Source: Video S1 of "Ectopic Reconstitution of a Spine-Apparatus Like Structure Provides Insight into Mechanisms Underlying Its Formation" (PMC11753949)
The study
The authors ask how synaptopodin, an actin-binding protein with no transmembrane region, contributes to forming the spine apparatus, a stack of smooth ER cisterns in neuronal dendritic spines. They express tagged synaptopodin in neurons and in COS-7 cells, a flat fibroblastic line convenient for fluorescence microscopy.

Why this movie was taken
It is part of the tests of how synaptopodin relates to the ER in non-neuronal cells. A living COS-7 cell expresses mRFP-synaptopodin (magenta) and the ER membrane marker EGFP-MOSPD1 (green); overlap of strong signals looks white. The cell is exposed to a drastically hypotonic solution, an approach used before to examine contacts between the ER and other structures. Single panel, 48 frames. The printed clock gives time after exposure to the hypotonic solution, from 0.0 to 70.5 min, so about 1.5 min per frame if evenly spaced. No scale bar is given; the exact imaging mode for this movie is not stated.

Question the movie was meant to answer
How do the ER and the synaptopodin signal each change during hypotonic treatment, and what happens to their spatial relationship?

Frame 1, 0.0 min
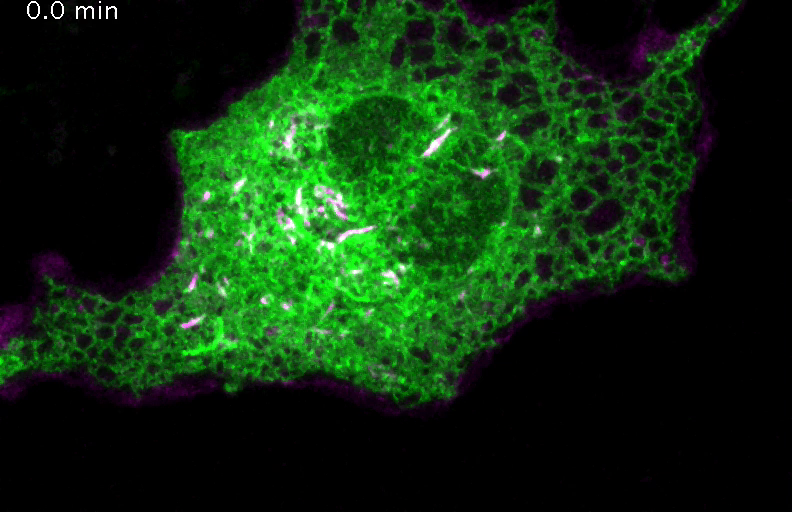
This COS-7 cell carries an intact ER, and much of its clustered synaptopodin already lies along that ER as the hypotonic challenge begins. The ER is one continuous membrane system, marked here by EGFP-MOSPD1, an ER membrane protein. It is crowded around two dark nuclear profiles (two nuclei or one lobed nucleus) and opens toward the thin periphery into tubules joined at three-way junctions, so its normal architecture is preserved.

Synaptopodin binds actin and has no membrane-spanning segment, so any hold on the ER must come through partner proteins or lipids. In this cell mRFP-synaptopodin forms short rods, curved bars and small clusters, mostly in the central cytoplasm, and many coincide with strong MOSPD1 signal. These are probably actin-associated assemblies with ER alongside. A fainter synaptopodin pool follows the cell margin beyond the ER network, probably in cortical actin, so not all of the protein is ER-associated.

Where ER is this dense, overlap could be mere crowding at light-microscope resolution. Hypotonic swelling tests that: in earlier work, water entry turned ER tubules into large vesicles that stayed attached to other structures at contact sites. If synaptopodin is truly linked to the ER, its assemblies should stay against the swollen membranes; otherwise the two should separate.

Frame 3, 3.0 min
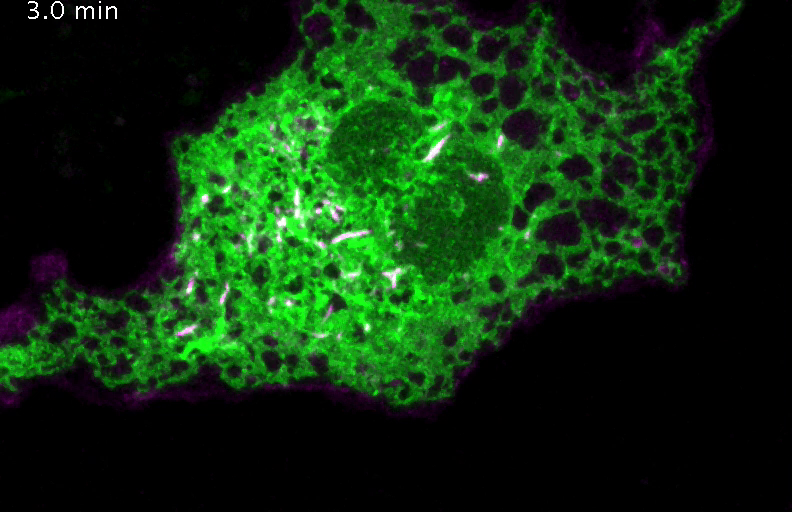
The ER begins to reorganise as water enters, but it has not yet broken into obvious large vesicles. Little changes in the first 1.5 min. By 3 min the fine peripheral mesh has coarsened into thicker MOSPD1-positive strands around larger gaps, and rounded ER-free spaces have opened through the dense central ER. The tubules are probably dilating and merging as osmotic swelling overtakes the membrane curvature that keeps them thin. The gaps are probably expanded cytosol or swollen organelles lacking MOSPD1, rather than ER lumen, since many look like enlarged meshes of the original network.

Synaptopodin assemblies are more stable than the membranes around them. The rods between and beside the nuclei keep their shape and stay against MOSPD1-rich ER, while the ring-like cluster beside the nuclei loses several bars, through disassembly or a focus shift as the cell swells. This persistence fits a link to the ER, but the ER is still too crowded to exclude simple proximity.

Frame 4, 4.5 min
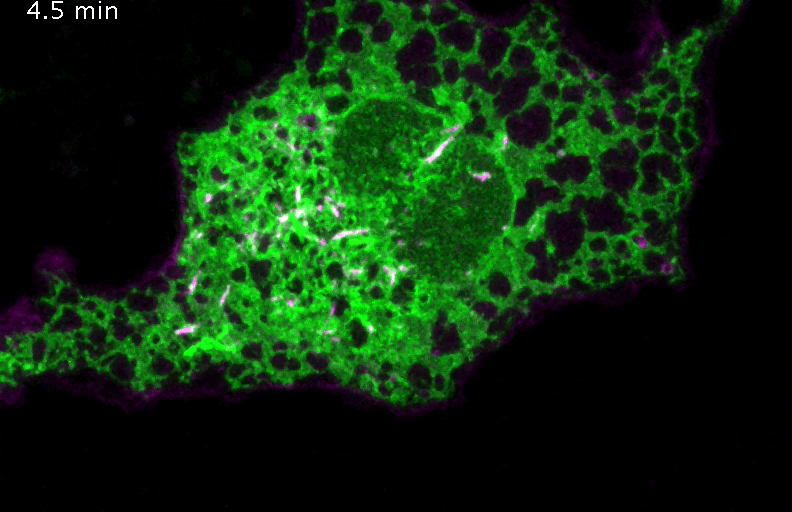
The ER-free spaces keep widening, and some neighbours appear to join, so the ER is squeezed into fewer, thicker strands rather than breaking up. The spaces beyond the nuclei now have lobed, irregular outlines, unlike the smooth round profile expected of a pressurised ER vesicle. Many also hold a faint synaptopodin haze, which supports expanded cytosol, although swollen organelles may fill others. The nuclear envelope, which is continuous with the ER, now stands out as a smooth MOSPD1 rim around broader nuclear profiles. The nuclei are probably taking up water too, though a focus shift could contribute.

Most synaptopodin rods keep their length and curvature while the membrane around them rearranges. Small clusters are less fixed: the branched one beside the lower nucleus now looks like a bar and a separate dot. New gaps open beside several rods, yet most rods still border or overlap MOSPD1-positive membrane. That is consistent with attachment, but the ER remains too dense to prove it.

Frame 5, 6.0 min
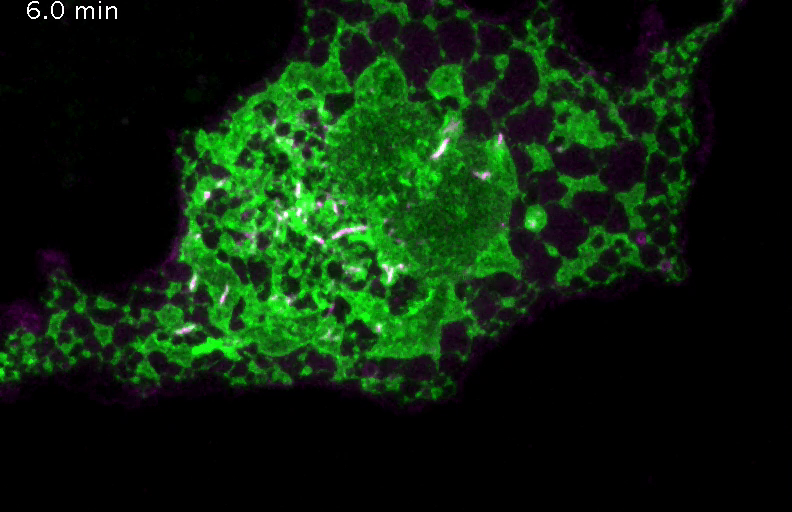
The ER crosses from coarsening into swelling and beading, the sharpest change so far. In the thin extension and along the margins, many strands become MOSPD1-positive beads joined by fine threads, probably because osmotic pressure and membrane tension make the tubules unstable, so that lumen and membrane collect in swellings. This is a likely first step toward vesicles, though continuity between beads is unresolved. Nearer the nuclei, ER gathers into broad, smooth-edged patches, probably dilated cisternae or merged sheets, and a rounded MOSPD1-positive body appears beside the lower nucleus. Similar patches obscure the crisp nuclear rim, perhaps partly through a focus shift.

Synaptopodin rods mostly persist and still lie on or beside MOSPD1-rich membrane. The internuclear rod looks shorter, with a fainter segment next to it lying over a bright ER patch. The branched cluster's dot nearly rejoins its arms, so its earlier separation was probably focus or small movement rather than disassembly.

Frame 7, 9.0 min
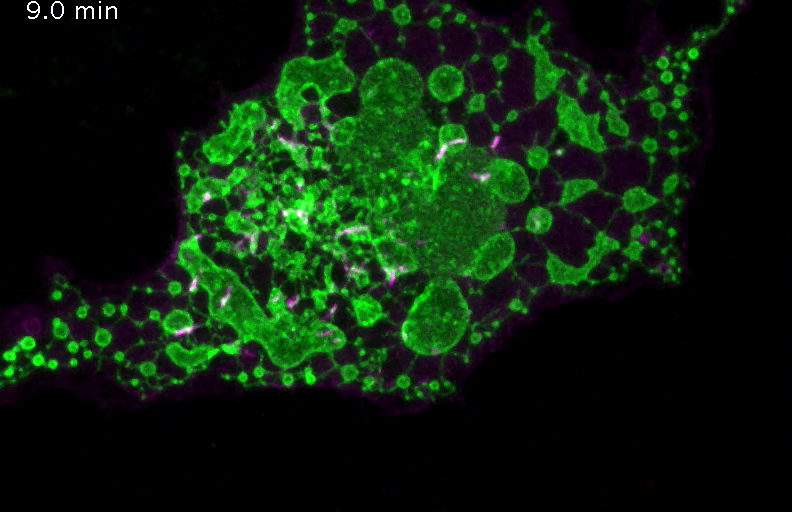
The ER passes from beading into true vesiculation. Peripheral beads inflate into small MOSPD1-rimmed vesicles with dimmer interiors, while the broad patches around the nuclei round up into much larger sacs. This supports the earlier reading of those patches as dilated cisternae. Vesicle size probably follows local membrane supply, sheets giving large sacs and tubules small ones. Fine threads still join many vesicles, so fragmentation looks incomplete. Some sacs bulging against the nuclei could be dilated nuclear envelope.

With the ER opening up, synaptopodin's position becomes more informative. A bar near the thin extension now lies along one side of a vesicle, and the internuclear assembly bends over another; its fainter segment has become a second arm, so its apparent shortening at 6 min was probably not disassembly. Most small peripheral vesicles lack rods, suggesting local attachment rather than general coating. One rod beyond the nuclei now has little MOSPD1 beside it, so contact is not universal in this view.

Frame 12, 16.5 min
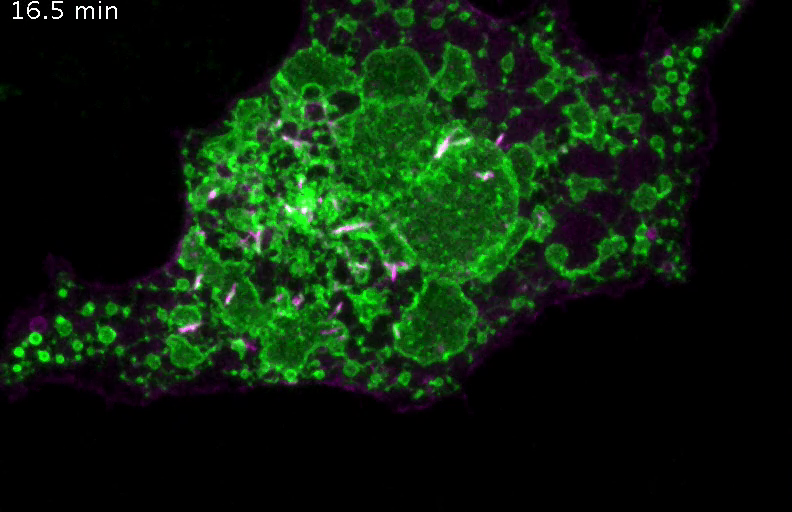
Vesiculation stalls and the ER relaxes: its sacs stop rounding up and become slack. The shift comes mainly between 10.5 and 13.5 min. Smooth sacs near the nuclei turn angular or scalloped first, by 12 min, and several round vesicles at the far margin lose their outlines by 13.5 min; afterwards change is slow. Luminal pressure has probably fallen, leaving excess membrane, perhaps through volume recovery or leakage. The lower nucleus now has a fuller, clearer MOSPD1 rim, and its flanking sacs flatten against it, so compression or a focus shift may contribute there, but not at the thin margin. The elongated sac near the thin extension becomes more lobed, while the outermost small vesicles in the extension stay round. Connecting threads are harder to see near the nuclei, but loss of continuity is not established.

Synaptopodin rods largely hold position and shape while this membrane deforms. The internuclear assembly brightens and keeps MOSPD1-rich membrane beside it even though its round vesicle is lost, and the bar near the extension still borders its vesicle. Such persistence favours attachment, but the rod with little adjacent MOSPD1 remains an exception.

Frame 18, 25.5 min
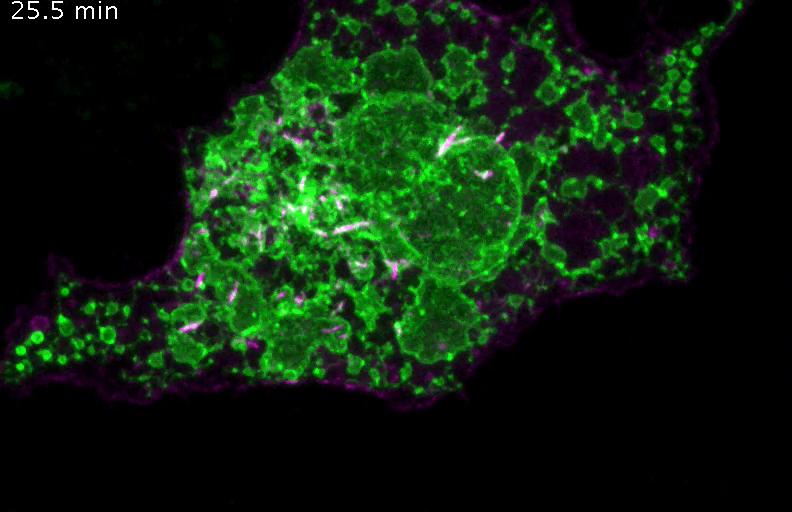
The ER stays slack, with no new round of vesiculation and little net change in the thin periphery, where vesicles are about as irregular as at 16.5 min. Change is clearer near the nuclei: the large sacs lose more of their smooth outlines, and the flattened sac beside the lower nucleus blends into a rounder, clearer nuclear rim. Slack membrane fills several ER-free spaces beside the upper nucleus, whereas toward the far margin such spaces remain broad and rounded, crossed or edged by fine MOSPD1 threads. These threads suggest that some sacs remain connected, or are reconnecting. The outermost vesicles in the thin extension stay round, so slackening is uneven, perhaps because some of them are sealed off.

Synaptopodin rods again outlast the membrane shapes around them. The internuclear arms stay against MOSPD1-rich membrane, and the bar near the extension keeps its place beside its now more irregular sac. Short bars beside the bright central ER cluster become clearer at about 21–24 min, then partly fade, more likely through small focus changes than assembly. Contact through both swelling and slackening strengthens the case for attachment, though the crowded centre remains ambiguous.

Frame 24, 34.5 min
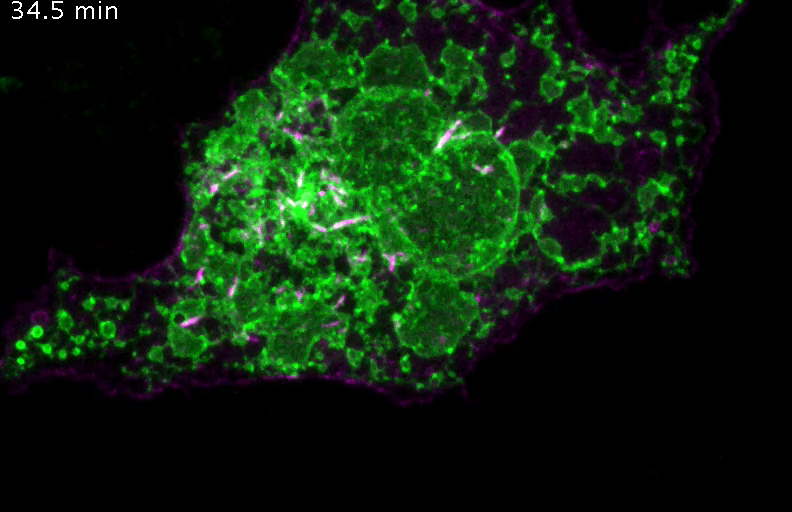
The ER's slack state persists with only slow, small changes. Far-margin vesicles, irregular since about 13.5–16.5 min, keep similar outlines, and those near the narrow tip beyond the nuclei are still mostly irregular profiles rather than rings. Fine MOSPD1-positive threads continue to span the broad ER-free spaces, so part of the ER is probably still connected or is returning to tubules. The large perinuclear sacs remain, scalloped and angular: the ER has lost its tautness without recovering its network, perhaps because luminal pressure has settled at a new balance. In the thin extension some vesicles turn irregular, while the outermost stay fairly round and bright, perhaps because they are sealed off.

Synaptopodin assemblies hold their positions. The internuclear arms, the long central bar and the bar beside the extension's sac all still border MOSPD1-rich membrane. Short central bars fade around 31.5 min and return in the same places by 34.5 min, supporting focus fluctuation rather than turnover. Attachment therefore seems durable, but prolonged proximity alone cannot show what molecule makes it.

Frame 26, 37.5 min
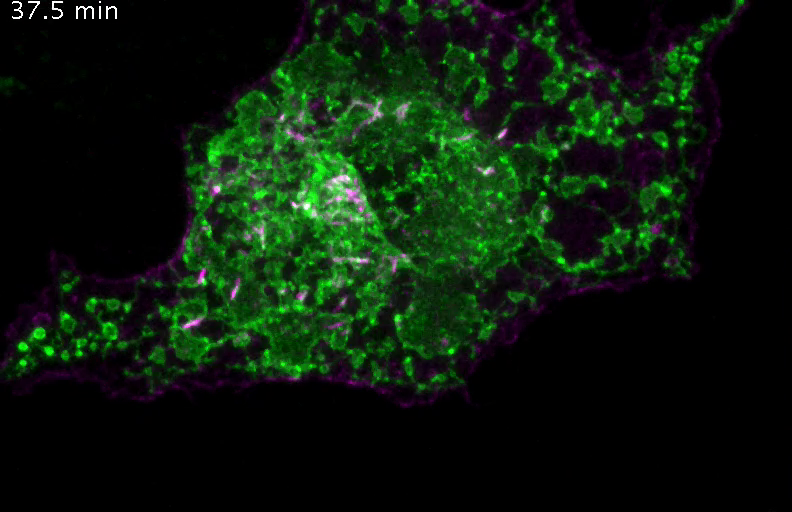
The cell centre looks transformed within 1.5 min, but the change is too local to read as a new stage of ER remodelling. Little changes until 36 min; by 37.5 min both nuclei lose their smooth MOSPD1 outlines, irregular ER-poor gaps appear over them, and dense ER gathers along a sharp oblique edge beside them. The large sacs flanking the nuclei also lose their crisp rims, while the far-margin network, the thin extension and the cell edge stay almost identical. The thick centre has therefore probably changed height relative to the imaged plane, through a focus shift or a brief flattening of the cell. The movie cannot separate these, and nuclear rupture cannot be judged.

The synaptopodin view supports a change of height. The thick internuclear rod and the long central bar dim, and branched assemblies not seen before appear over the upper nucleus. Short bars crowd the dense ER at the oblique edge, around the place of the central ring-like cluster, and are probably assemblies at another level rather than rods that have moved. The thin internuclear arm, the rods near the extension and the one beyond the nuclei keep their places, so no separation of synaptopodin from ER is shown.

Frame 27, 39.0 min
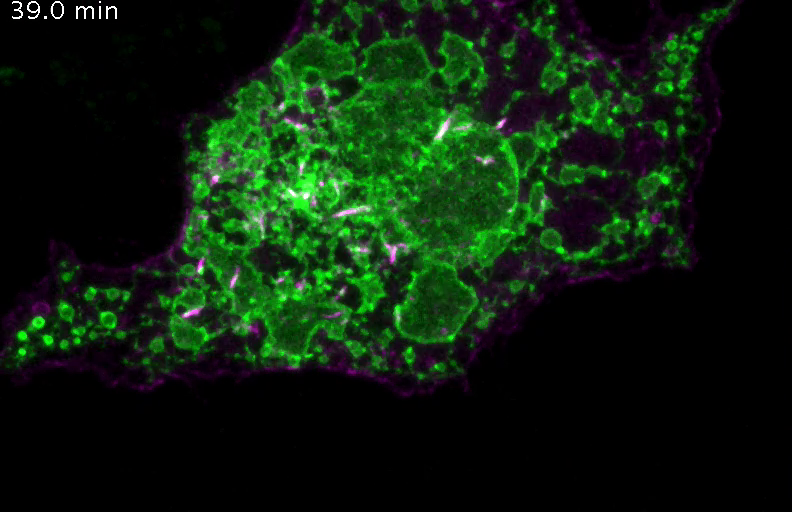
The cell centre regains a sharply outlined ER within 1.5 min, so its altered look at 37.5 min was transient. The large sacs around the nuclei again have crisp MOSPD1 rims, a smooth nuclear outline returns on the side facing the far margin, and the dense oblique edge is gone. In the same interval the whole cell, rods and margin included, is displaced together, about three times farther than in any other interval. That is the mark of a moved stage or dish rather than cell movement, so the preparation was probably disturbed here, possibly with its solution. Recovery is not exact: mottled MOSPD1 signal still covers much of the upper nucleus. The sac beside the lower nucleus is now smoother-edged than its scalloped form at 36 min, a possible first sign of renewed tension, but far-margin vesicles are still as irregular as before.

The thick internuclear synaptopodin rod reappears in its old place, while the branched assemblies over the upper nucleus and most bars at the oblique edge vanish, probably because they lie at another height. The forked cluster below the nuclei and rods near the extension persist beside MOSPD1-positive membrane. The 37.5-min view therefore does not show that synaptopodin and ER moved together, though it leaves attachment plausible.

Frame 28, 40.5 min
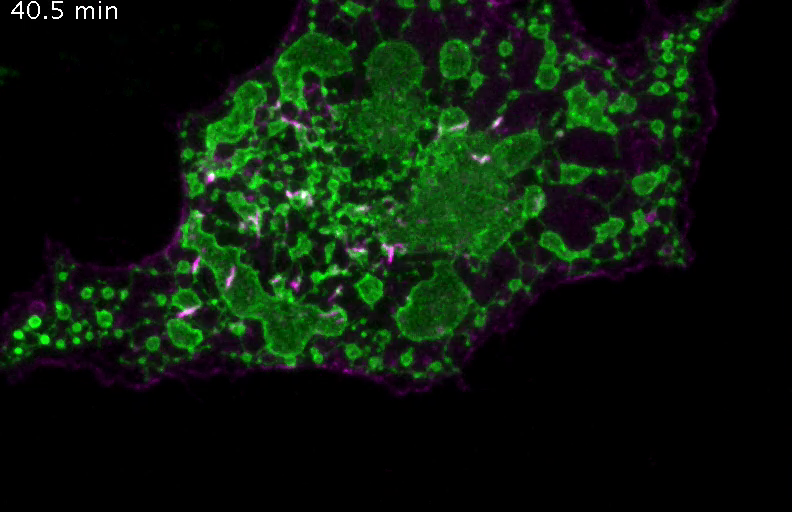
The ER begins a second swelling, this time within 1.5 min. Scalloped sacs and vesicles at the far margin, almost unchanged in shape since about 16.5 min, turn smooth and fuller together, and those in the thin extension round up too. Focus cannot easily explain a shape change in such thin cytoplasm. Water is probably re-entering the lumen; because the cell was displaced just before, a change of bathing solution is a plausible trigger, but nothing here reports it. The dense central tangle of 39 min also gives way to separate small vesicles and lobed sacs with cytosol between them. There a more basal plane contributes: the nuclear rim facing the far margin is lost, and even, mottled MOSPD1 signal, probably envelope seen face-on, covers the nuclei. The long sac near the thin extension forms a continuous lobed outline, and fine threads still join many peripheral vesicles.

The thick internuclear synaptopodin rod and the long central bar dim strongly, probably out of plane, though disassembly is possible. The thin internuclear arm now borders a rounded sac, and bars beside the forked cluster lie against discrete ER patches. In this opened centre, contact is harder to dismiss as crowding, while most small vesicles carry no rod.

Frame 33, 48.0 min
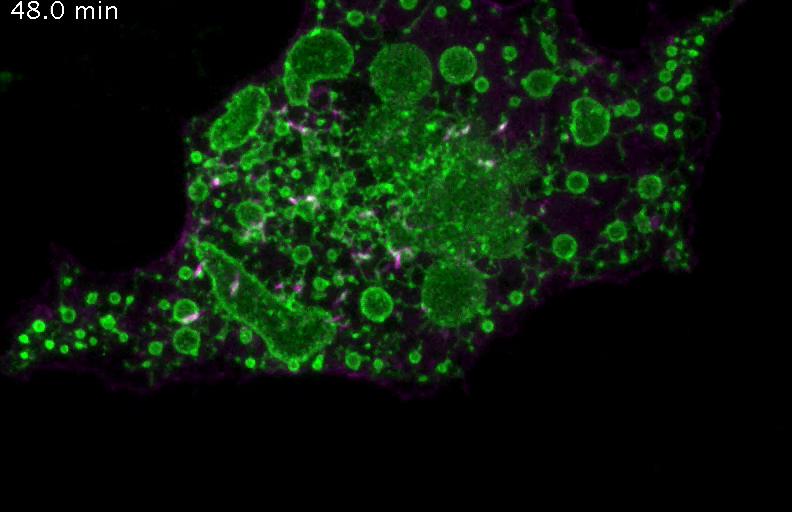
The ER's second swelling, under way since 40.5 min, runs toward completion. Slack, scalloped sacs refill into smooth, taut bodies: the one flanking the lower nucleus passes through a teardrop to a near-sphere, and the star-shaped sac toward the far margin squares off at 42–43.5 min and rounds up by about 45 min. Many smaller far-margin vesicles are near-circular by 43.5 min, sooner than the large sacs, probably because less water is needed to fill them. Some cover less area as they round up, as flattened sacs would when inflating at constant membrane area. Water is probably re-entering the lumen, and sacs that can re-pressurise are unlikely to have been permanently leaky. The long sac near the extension smooths without becoming spherical, perhaps constrained by its attachments or shape. Fine threads still link some vesicles.

Synaptopodin bars that remain visible stay put while membranes tighten around them. The bar near the extension remains against its now-round vesicle, and a central bar borders another. Fewer assemblies are detected than at 39 min, chiefly short central bars, mainly because the plane is more basal, though some loss is possible. The thick internuclear rod returned at 42 min, so its dimming was probably focal, before fading again. Rod-free vesicles round up too, so swelling needs no visible synaptopodin assembly.

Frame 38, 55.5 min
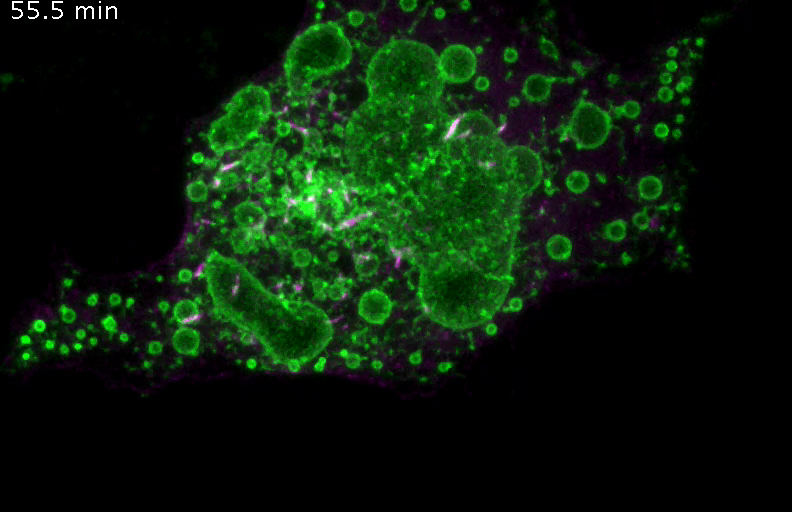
The ER stays in its second swollen state, with its sacs still taut. Little changes until 51 min; then the focal plane appears to dip toward the cell's base at 52.5 min, shrinking the nuclear and large-sac profiles, and rise higher by 54 min. The mottled discs flanking the nuclei now show wider MOSPD1 rims around dimmer interiors, so they were probably the undersides of sacs. Pale rounded sacs also appear against the nuclei, though they may have lain out of view. Some rounding looks real: the long sac near the extension loses its pointed, scalloped outline. Fewer threads join the far-margin vesicles, through a higher plane or further fragmentation.

The thick internuclear synaptopodin rod and long central bar return together, making their earlier disassembly unlikely. The rod borders a pale rounded sac, and other bars crowd the bright central ER, where overlap is again ambiguous. The bar near the extension still hugs its vesicle, the clearest evidence here for durable attachment.

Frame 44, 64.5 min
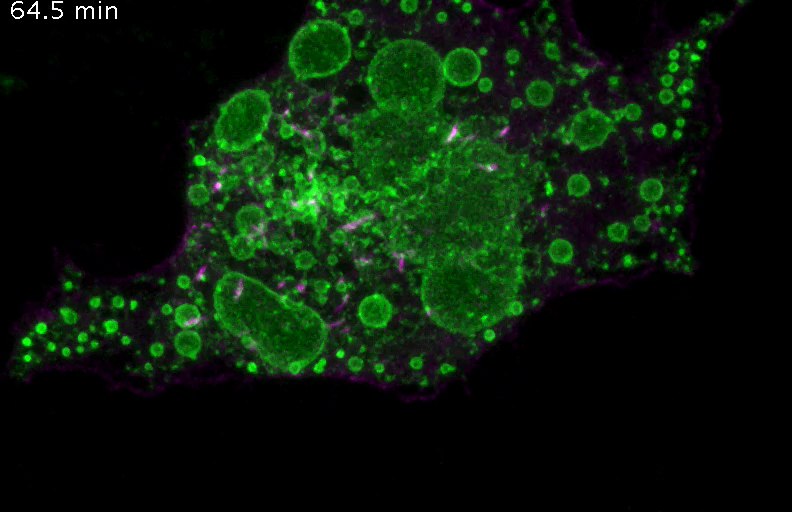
The ER's large sacs keep rounding toward minimal-surface shapes, while small vesicles hardly change size. The kidney-shaped sac on the central-cluster side becomes nearly spherical by 63–64.5 min, its lobed neighbour becomes oval, and the long sac near the extension shortens, broadens and loses its waist, its length falling from about 2.6 times its width at 52.5 min to 1.8 times now. Earlier constraints on that sac therefore seem to be yielding, probably through sustained luminal pressure and slow membrane relaxation. The formerly star-shaped sac toward the far margin stays taut and almost round; its edge looks smoother or rougher as the focal plane alternates between frames, with no lasting change in shape. Pale sacs beside the nuclei fade as cortical synaptopodin at the cell margin sharpens, suggesting a more basal focal plane rather than sac loss.

Synaptopodin bars outlast this reshaping. One over the long sac holds its place as the sac's end retracts toward it; it dims when the lumen looks darkest at 57 min and returns in more basal views, so it probably lies against the sac's underside. The bar near the extension still touches its vesicle. The thick internuclear rod keeps its place and most of its brightness even as its pale sac fades.

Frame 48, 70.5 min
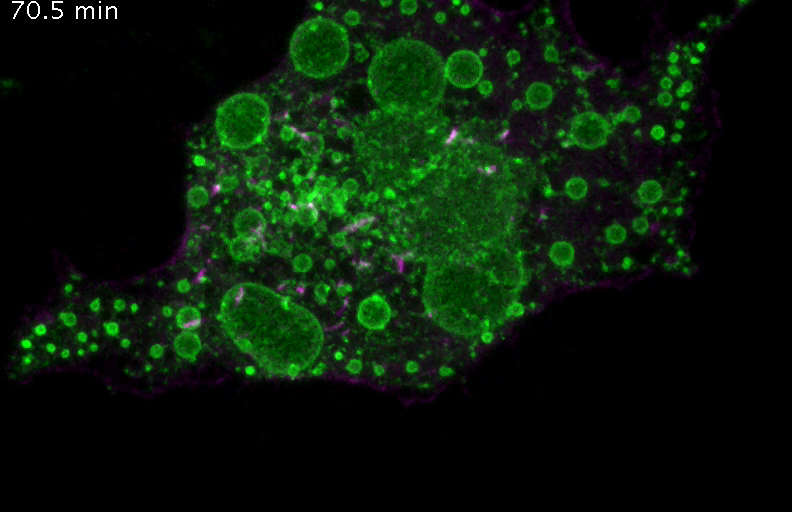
The ER ends the movie still swollen, with its large sacs near minimal-surface shapes. The oval one beside the cluster becomes nearly spherical, and the long one becomes a shorter, smoother oval, about 1.6 times as long as wide. The formerly star-shaped sac toward the far margin stays almost round but has become slightly smaller. A thread still seems to join it to a neighbour, so continuity may not be wholly lost. From about 67.5 min the dense central cluster again resolves into distinct small MOSPD1-rimmed vesicles. Such vesicles were already visible there in the basal views at 48–52.5 min, and short synaptopodin bars that vanished in those views fade again now, so a slightly lower plane probably explains most of this, with little new vesiculation.

In this opened view a synaptopodin bar lies on one side of a small vesicle, and the forked assembly persists where two vesicles meet. The bars over the long sac and beside the extension also stay with their membranes. Several lasting bars are nevertheless about 30–45% weaker than at 39 min, through bleaching, focus or partial disassembly. Synaptopodin thus remains at local patches of drastically remodelled ER, which favours tethering there, probably through an ER-bound partner. Many vesicles lack it, and this movie cannot identify the link.

